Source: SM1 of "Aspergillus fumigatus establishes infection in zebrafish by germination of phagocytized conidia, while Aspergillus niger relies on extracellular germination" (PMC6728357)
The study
The authors inject about 150 fungal spores (conidia) into the hindbrain ventricle of zebrafish embryos about 28-30 h after fertilisation, and follow the fungus and the embryo's innate immune cells by live confocal microscopy. They compare the two species, and wild-type fungi with cell wall mutants.

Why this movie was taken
It follows macrophages in an embryo injected with A. niger not described as mutant. The embryo is Tg(mpeg1:EGFP), with macrophages in green; the fungus carries a red fluorescent protein (called mCherry in the text, dsRed in the strain table). Both are overlaid on a bright-field image in a single panel. The embryo is anaesthetised and embedded in agarose; time-lapse stacks were taken with a 20x objective. The printed clock, read as hours:minutes after infection, runs from 04:00 to 16:26 over 200 frames, about 3.7 min apart on average. No scale bar is shown.

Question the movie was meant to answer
How do the injected fungus and the macrophages behave, and where are they relative to each other, over these hours?

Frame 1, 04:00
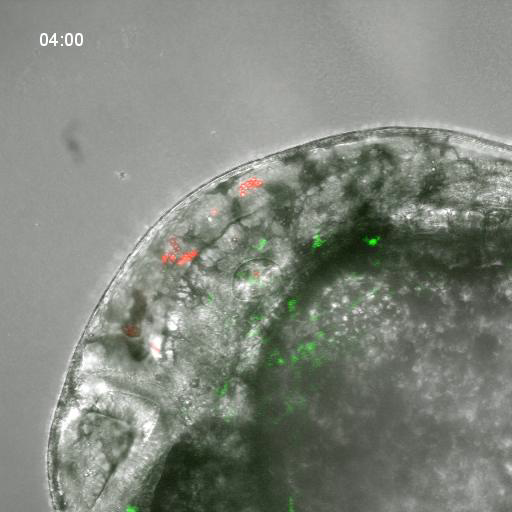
The hindbrain ventricle, a fluid-filled cavity, has received Aspergillus niger conidia in an embryo about 32-34 h old that must rely on innate immunity. Its mpeg1:EGFP-labelled macrophages arise early, spread over the yolk and enter the head, where they normally crawl through tissue, sense fungal wall sugars and engulf spores. Neutrophils are unlabelled here. In other work, conidia wake by taking up water and swelling, then extend a germ tube that becomes a hypha, soon too long for one phagocyte to swallow. The movie therefore tests whether macrophages reach and contain the spores before they germinate.

At 4 h the fungus still seems to be in the spore stage: its fluorescent protein marks packed clusters of small round bodies in the dorsal head, above the round otic vesicle, with a few scattered ones. A short thin streak farther forward could be an early filament, but I would not call it one yet. Most macrophages lie ventrally, around the ear and over the yolk, and none clearly covers the main clusters. One small fungal signal sits beside macrophage signal over the otic vesicle, but overlap in this flattened view does not prove uptake. Recruitment thus looks slight so far, though a single frame cannot show whether the macrophages are moving.

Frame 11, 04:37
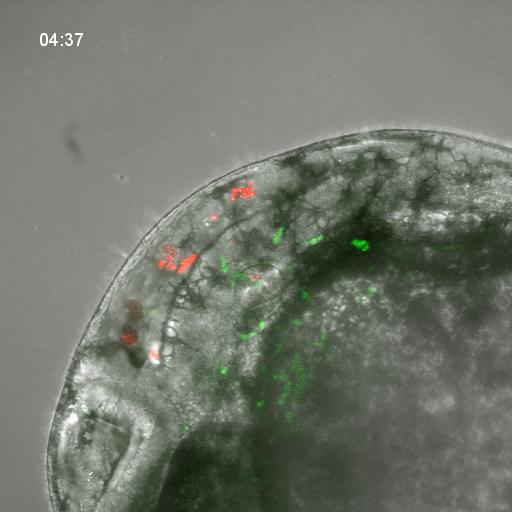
The macrophages are actively patrolling, but they have not yet gathered on the spores. Over these 37 minutes the cells behind the ear and along the yolk margin repeatedly stretch, branch and round up again, the shape changes of crawling driven by actin-rich protrusions. By 04:37 macrophage signal has also appeared at the front of the otic vesicle, nearer the forward spore cluster, with a thin extension lying over the vesicle. That could be early chemotaxis toward fungal or wound signals, but other cells move along the yolk without a shared heading, so ordinary surveillance fits as well.

The conidia still look ungerminated. The rear cluster changes outline around 04:26, so its spores are probably loosely held and shifted by fluid or tissue movement; an unlabelled neutrophil could also move them. The forward streak now looks compact rather than longer, which weakens the filament reading. The fungal signal over the ear persists beside macrophage signal, with uptake still unproven.

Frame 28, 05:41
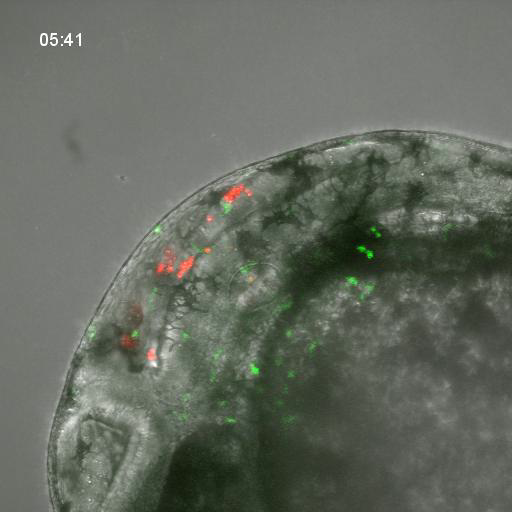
Macrophages are now entering the dorsal head and touching the fungus, although they do not yet enclose the main clusters. By 04:48 one reaches the rear cluster, but by 05:00 macrophage signal lies along the skin behind it, so this contact was probably brief. Later an elongated macrophage extends between ear and cluster, and by 05:41 macrophage signal abuts the cluster's underside. Others now lie beside the foremost fungal patch and along the dorsal skin, which favours recruitment over surveillance alone, though many remain on the yolk.

The fungal signal over the ear separates into two spots. One stays; the other leaves the vesicle's upper edge after about 05:18 and travels toward the forward cluster, ending beside a thin macrophage process. Conidia cannot crawl, so a phagocyte probably carries it. Partial overlap with EGFP favours a macrophage, without proving internalisation.

The rear cluster shifts and lengthens, with small bodies at its edge, but I see no clear germ tubes.

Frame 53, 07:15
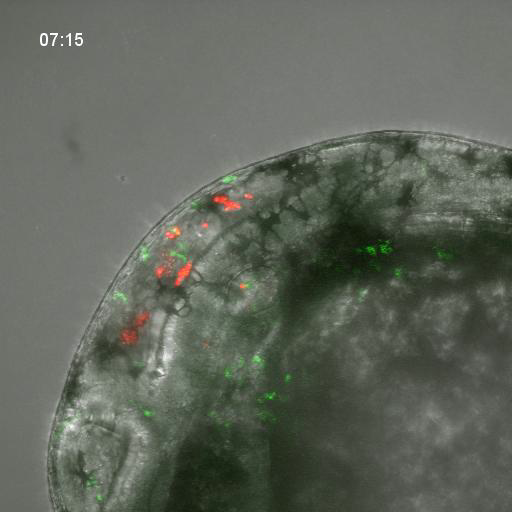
Macrophages now pick up conidia and carry them off, strengthening the case for uptake, although the main spore masses stay largely uncovered. The compact forward packet that began as a streak gains EGFP overlap at 05:48, a macrophage curls round it by 05:56, and at 06:00 packet and cell have left that place together. The packet shows several round bodies as it travels, so it was spores, not a filament. It moves dorsally with its EGFP, reaches the forward cluster by about 06:18, lingers there, crosses it around 07:00 and lies dorsal to it at 07:15. The spore that left the ear earlier probably also reaches this cluster near 05:50. By 06:00 a single spot trailing a thin EGFP process has moved on toward the foremost patch, and a similar spot later travels ventrally without clear EGFP.

The spot over the ear, stationary until about 06:11, also becomes mobile, moving around the front of the vesicle and back over it beside a stretching macrophage. Such shared travel is hard to explain by drift and fits phagocytosis, though spores held on the cell surface remain possible.

More macrophages line the dorsal skin and contact the clusters, while others still patrol the yolk margin. Large aggregates may be too bulky for one cell to engulf. I see no clear germ tubes by 07:15.

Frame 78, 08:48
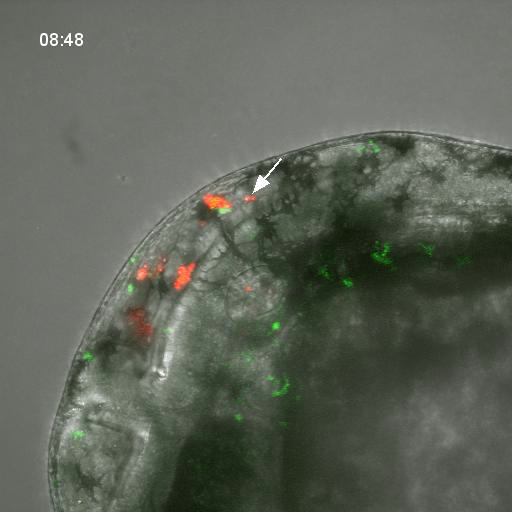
Macrophages now engage the spore masses more closely and seem to gather spores together. The double-labelled packet dorsal to the forward cluster moves back and merges with that cluster by 07:30, so a macrophage probably delivers spores to a clump as well as removing them. At the rear mass, one cell passes between it and its small outlying packet around 07:30-07:45. EGFP overlaps the mass at about 08:00, lies below it near 08:26, overlaps strongly at 08:33 and then stays along its underside. Meanwhile the mass becomes compact and shifts forward, whereas the outlying packet keeps its place. That difference argues against whole-head movement and fits phagocytes pulling spores together, though a flattened view cannot show how many are inside cells. The foremost patch gets only brief EGFP overlap near 08:00, and many macrophages still patrol the yolk margin.

The outlying packet, which the authors mark with an arrow from 08:18, lacks clear EGFP after 08:00. By 08:48 it looks double: probably two neighbouring, swelling conidia, since no tube projects. Over the ear, the fungal spot rests in place through this interval, and it dims as its EGFP partner fades, so its carrier may have left, changed depth or died.

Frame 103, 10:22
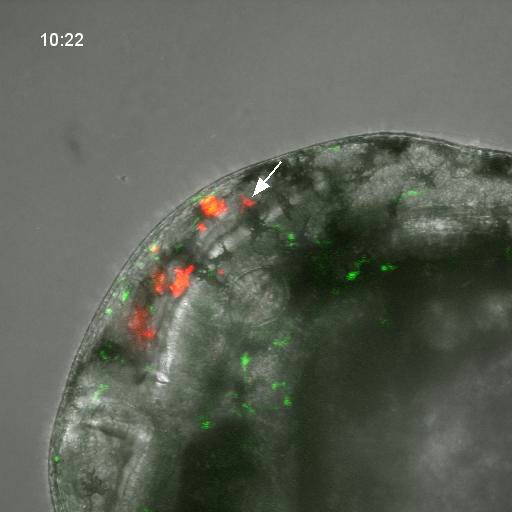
Phagocytes keep redistributing small fungal packets while the large masses stay in place. The spot over the ear resumes travelling at about 08:56, rounds the front of the vesicle by 09:22 and crosses the hindbrain to the forward cluster by 09:41. Up to then it has only faint or intermittent EGFP beside it. From 09:48 it overlaps EGFP strongly, passes the cluster's dorsal edge and lies under the skin by 10:15-10:22, so a macrophage probably carries it on this last stretch. Its first carrier may have been dim, out of focus or an unlabelled neutrophil; neutrophils hand conidia to macrophages in zebrafish infected with another Aspergillus (PMC6746390), but a handover is only a guess here. A second, dimmer spot leaves the dorsal edge of the ear around 09:15, travels beside EGFP toward the rear mass and is back near the vesicle by 10:07.

The arrowed packet stays put without lasting EGFP contact and enlarges by about 40% between 08:56 and 10:11. By 10:22 it has three corners and a thin arm, probably a first germ tube emerging outside macrophages. The packet beneath the rear mass also brightens, through growth or a focus shift. Macrophages repeatedly touch the rear mass, mostly on its skin side, without enclosing it, while many still patrol the yolk.

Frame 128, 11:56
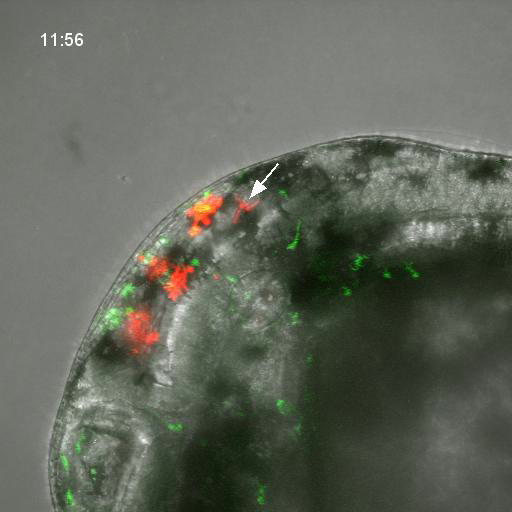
The fungus is now germinating. The arrowed packet shows three short arms by about 10:33, and these lengthen into slender tubes that diverge as a branched figure by 11:56. Rotating spores would not keep lengthening like this, and polarised secretion at the tips probably drives it. EGFP lies along the packet at 10:33 and comes close again around 11:15-11:26 but does not stay, so these germ tubes apparently emerge outside macrophages. The rear mass puts out short projections by about 11:10 despite its macrophage contact. The forward clusters become larger and more jagged, suggesting that germination is starting there too.

Macrophages meanwhile commit more to the rear mass. EGFP overlap, present in some part of it since 08:33, more than doubles around 10:44, and the packet beneath joins the mass and gains overlap by 11:03. The equally bright forward cluster shows almost none, so this is unlikely to be spill of fungal signal and fits phagocytes holding or engulfing some spores. On the skin side, rounded macrophages gather around the spore packet carried there earlier, which stays a single round spot. Containment therefore looks patchy, and many macrophages still patrol elsewhere.

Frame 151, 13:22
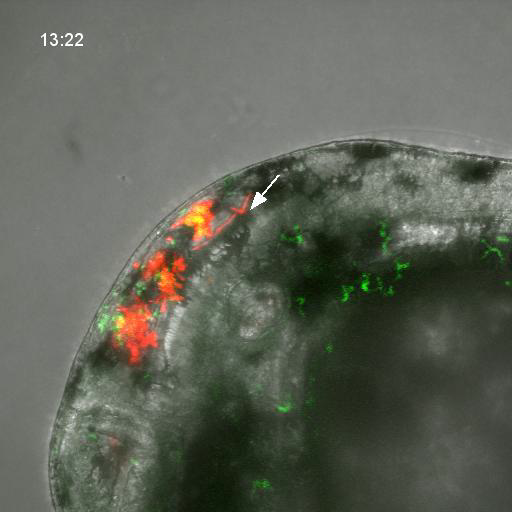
The fungus is now shifting from germination to hyphal growth, and the macrophages touching it are not visibly stopping it. The arrowed germ tubes lengthen modestly until about 12:52, then faster: one extends forward beneath the rear mass while another reaches dorsally, and by 13:22 they form a long, bent filament. Tip secretion of membrane and wall material probably sustains this elongation. The packet beneath the rear mass gives way, at about 12:11, to an EGFP-overlapping lobe on the side facing these tubes; by 12:45 the lobe has merged back into the mass. A macrophage may be moving spores around the mass, and its contact with the tubes is brief at most.

The forward clusters sprout finger-like projections, clear from about 12:05 and longer by 12:52, which confirms the germination suspected there. The rear mass grows spikier despite lasting EGFP overlap, so macrophages may hold or engulf some spores without preventing others from growing. EGFP overlaps the foremost cluster by 13:07 and remains at 13:22, but covers only part of it. In contrast, the carried packet under the skin, long bordered by macrophages, is still one round spot.

Faint fungal-channel signal also appears inside the midbrain chamber from about 13:15, possibly a spore that reached the midbrain ventricle. Many branched macrophages still gather along the yolk margin.

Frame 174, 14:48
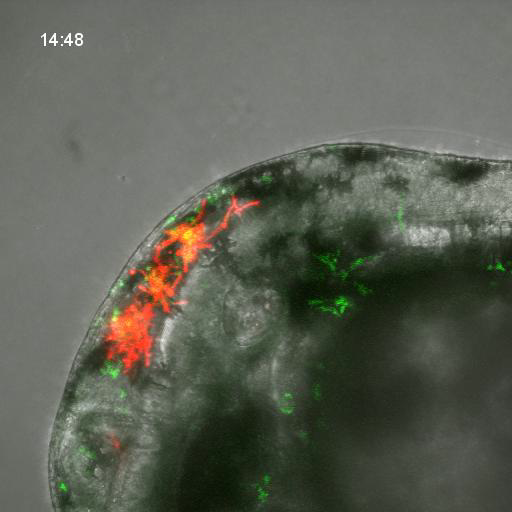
The fungus has moved into hyphal outgrowth from every main cluster, and macrophage contact is not visibly stopping it. The foremost cluster becomes bristly all round. By 14:07 the middle one sends a thin tube toward the brain tissue, and by 14:48 the rear mass has a hypha pointing at the skin. The arrowed filament meets or overlaps the rear mass by 14:07, and its tail end becomes a clear fork by 14:18, through branching or a second germ tube turning into view. Many tips extending at once help bring the colonies together, since the gaps between them narrow. The carried packet under the skin has still not sprouted, and it has lost its EGFP neighbours for most of this interval.

Macrophages probe these hyphae briefly: one lies along the forked end at 14:18, and EGFP sits between filament and rear mass at 14:33, but neither contact remains by 14:48. Hyphae this long are probably too large to engulf. EGFP still overlaps the rear mass and, in moving patches, the middle cluster, while at the foremost it stays confined to the skin side and shrinks. Stretched, branched macrophages persist behind the ear.

The signal in the midbrain chamber brightens and lengthens, which favours a growing fungal focus over a passing spore, although it is too blurred to show a hypha.

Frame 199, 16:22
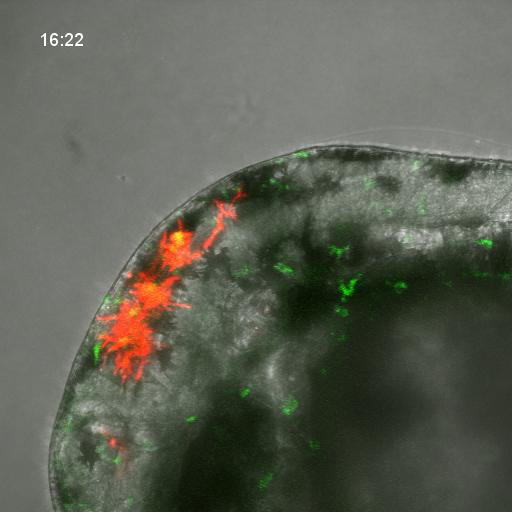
The fungus is consolidating into a nearly continuous hyphal mat, and macrophages still fail to enclose it. The foremost and middle colonies broaden and merge in outline by 16:22 as many tips extend, and the middle colony's thin tube toward the brain lengthens slightly. Growth is uneven: the arrowed filament gains little length, though its forked end becomes more branched. A gap separates it from the rear mass from 15:18 to 15:52, so the earlier meeting was probably overlap rather than fusion. The rear mass's skin-directed hypha is distinct until about 15:45, with EGFP beside it, then is replaced by shorter projections. Bending, rotation or pulling by phagocytes could explain that, and damage cannot be excluded.

EGFP in the rear mass narrows from about 15:48 to one bright round spot, fitting a few retained macrophages, and it also marks the middle colony's skin side around 15:37-15:50. Fewer macrophages line the skin beside the rear mass, perhaps having left, changed depth or died. One stays beside the foremost colony, while the branched cells behind the ear become more compact and dispersed. The carried packet under the skin is still a small round spot, so early uptake may have held back a few spores without preventing outgrowth elsewhere.

The midbrain signal grows further into a bright spot with faint extensions, and macrophages come up beside it from about 15:41.

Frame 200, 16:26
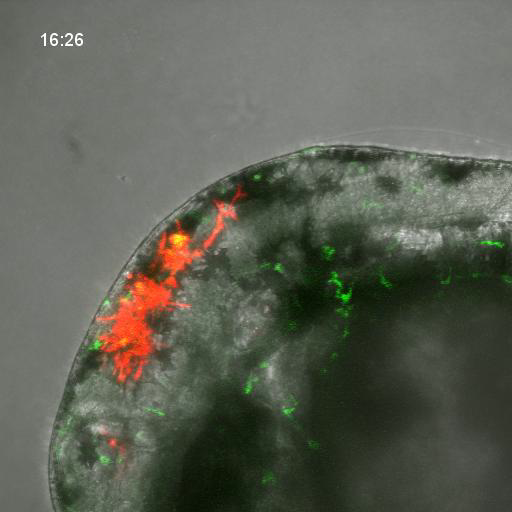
Macrophages remain motile at the end of the movie while the fungus hardly changes, as expected over four minutes of tip growth. The cells behind the ear stretch into a branched string again, and one at the yolk margin below the ear lengthens. The compaction I noted at 16:22 was therefore a passing phase of crawling, not lasting inactivity.

The macrophage on the skin side of the foremost colony rounds up against its edge, and EGFP overlap persists as one bright spot in the rear mass, consistent with a few phagocytes still attached to or holding fungus. Most other macrophages stay apart from the hyphae. A fungal lobe now nearly bridges the rear and middle colonies, but a shift in depth could explain this as well as growth.

Failure to contain the fungus here thus does not reflect a general loss of macrophage motility. More likely, clumped spores escaped uptake and became hyphae too large to engulf, though killing was not measured.

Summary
Macrophages of the zebrafish embryo crawl through the head, sense fungal walls and engulf particles small enough to swallow. *Aspergillus niger* escapes this limit by swelling, germinating and becoming hyphae.

At 04:00 the conidia lie in packed clusters in the dorsal head, while most macrophages patrol around the ear and yolk. From about 04:48 macrophages touch the clusters. Between 05:48 and 06:18 one picks up the small forward packet and carries it to the forward cluster, which it joins by 07:30. Between 08:56 and 10:22 a spore packet travels from the ear past this cluster to the skin, overlapping EGFP from 09:48. EGFP contacts the rear mass repeatedly, overlaps part of it continuously from 08:33 and more than doubles there around 10:44.

The arrowed packet enlarges before 10:11 and has short germ tubes by 10:33. The rear mass shows projections by about 11:10, the forward clusters sprout by 12:05, and all main clusters bear hyphae by 14:48. The forward colonies merge in outline by 16:22. Macrophages remain motile at 16:26, but a few touch the fungus and most stay apart. Large clumps probably escaped uptake and then outgrew the phagocytes.

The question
The movie answers the question partly. The fungus clearly passes from spores (04:00, 07:15) through germination (10:33 to 12:05) to a hyphal mat (14:48, 16:26). Macrophages clearly stay motile and reach the fungus unevenly: some line the dorsal skin, contact clusters or carry small packets (06:18, 10:22), while many remain along the yolk margin. They never visibly enclose a whole colony, and contact does not visibly stop growth.

Actual uptake, killing and germination inside cells remain unresolved, because flattened overlap cannot separate engulfed from adjacent fungus. Signal spill is an unlikely cause of the rear-mass overlap, since the bright forward cluster lacked it at 11:18. Neutrophils are unlabelled, and one embryo cannot establish typical behaviour.

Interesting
1. The rear mass moves forward relative to both the ear and the arrowed packet, which had lain at its tail end, before its hyphae appear. Much of the separation occurs between 07:30 and 08:41, as EGFP works on the mass. Macrophages also carry a packet into the forward cluster. They may therefore build clumps too large to swallow. I am fairly sure of the movements, less of the cause: ventricular fluid could contribute. Inert beads and macrophage depletion would separate these.

2. The packet carried to the skin stays a small round spot from 10:22 to 16:26, while free spores become hyphae. In zebrafish infected with *A. fumigatus*, macrophages inhibit germination (PMC6091969), so uptake may have arrested or killed it. Yet the macrophage-contacted rear mass sprouts before the forward clusters do, so contact alone does not prevent germination. Confidence is moderate for the spot, low for the cause. Scoring single spores in three dimensions, with and without macrophages, would test it.

3. Fungal-channel signal appears in the midbrain chamber near 13:15 and grows until 16:26, with macrophages beside it from about 15:41. The midbrain ventricle connects with the hindbrain ventricle, so a drifted or carried spore may be growing there. Steady growth makes this likely, but a focus change or pigment autofluorescence remains possible. Uninjected controls, a fungal wall stain and spore tracking would decide.

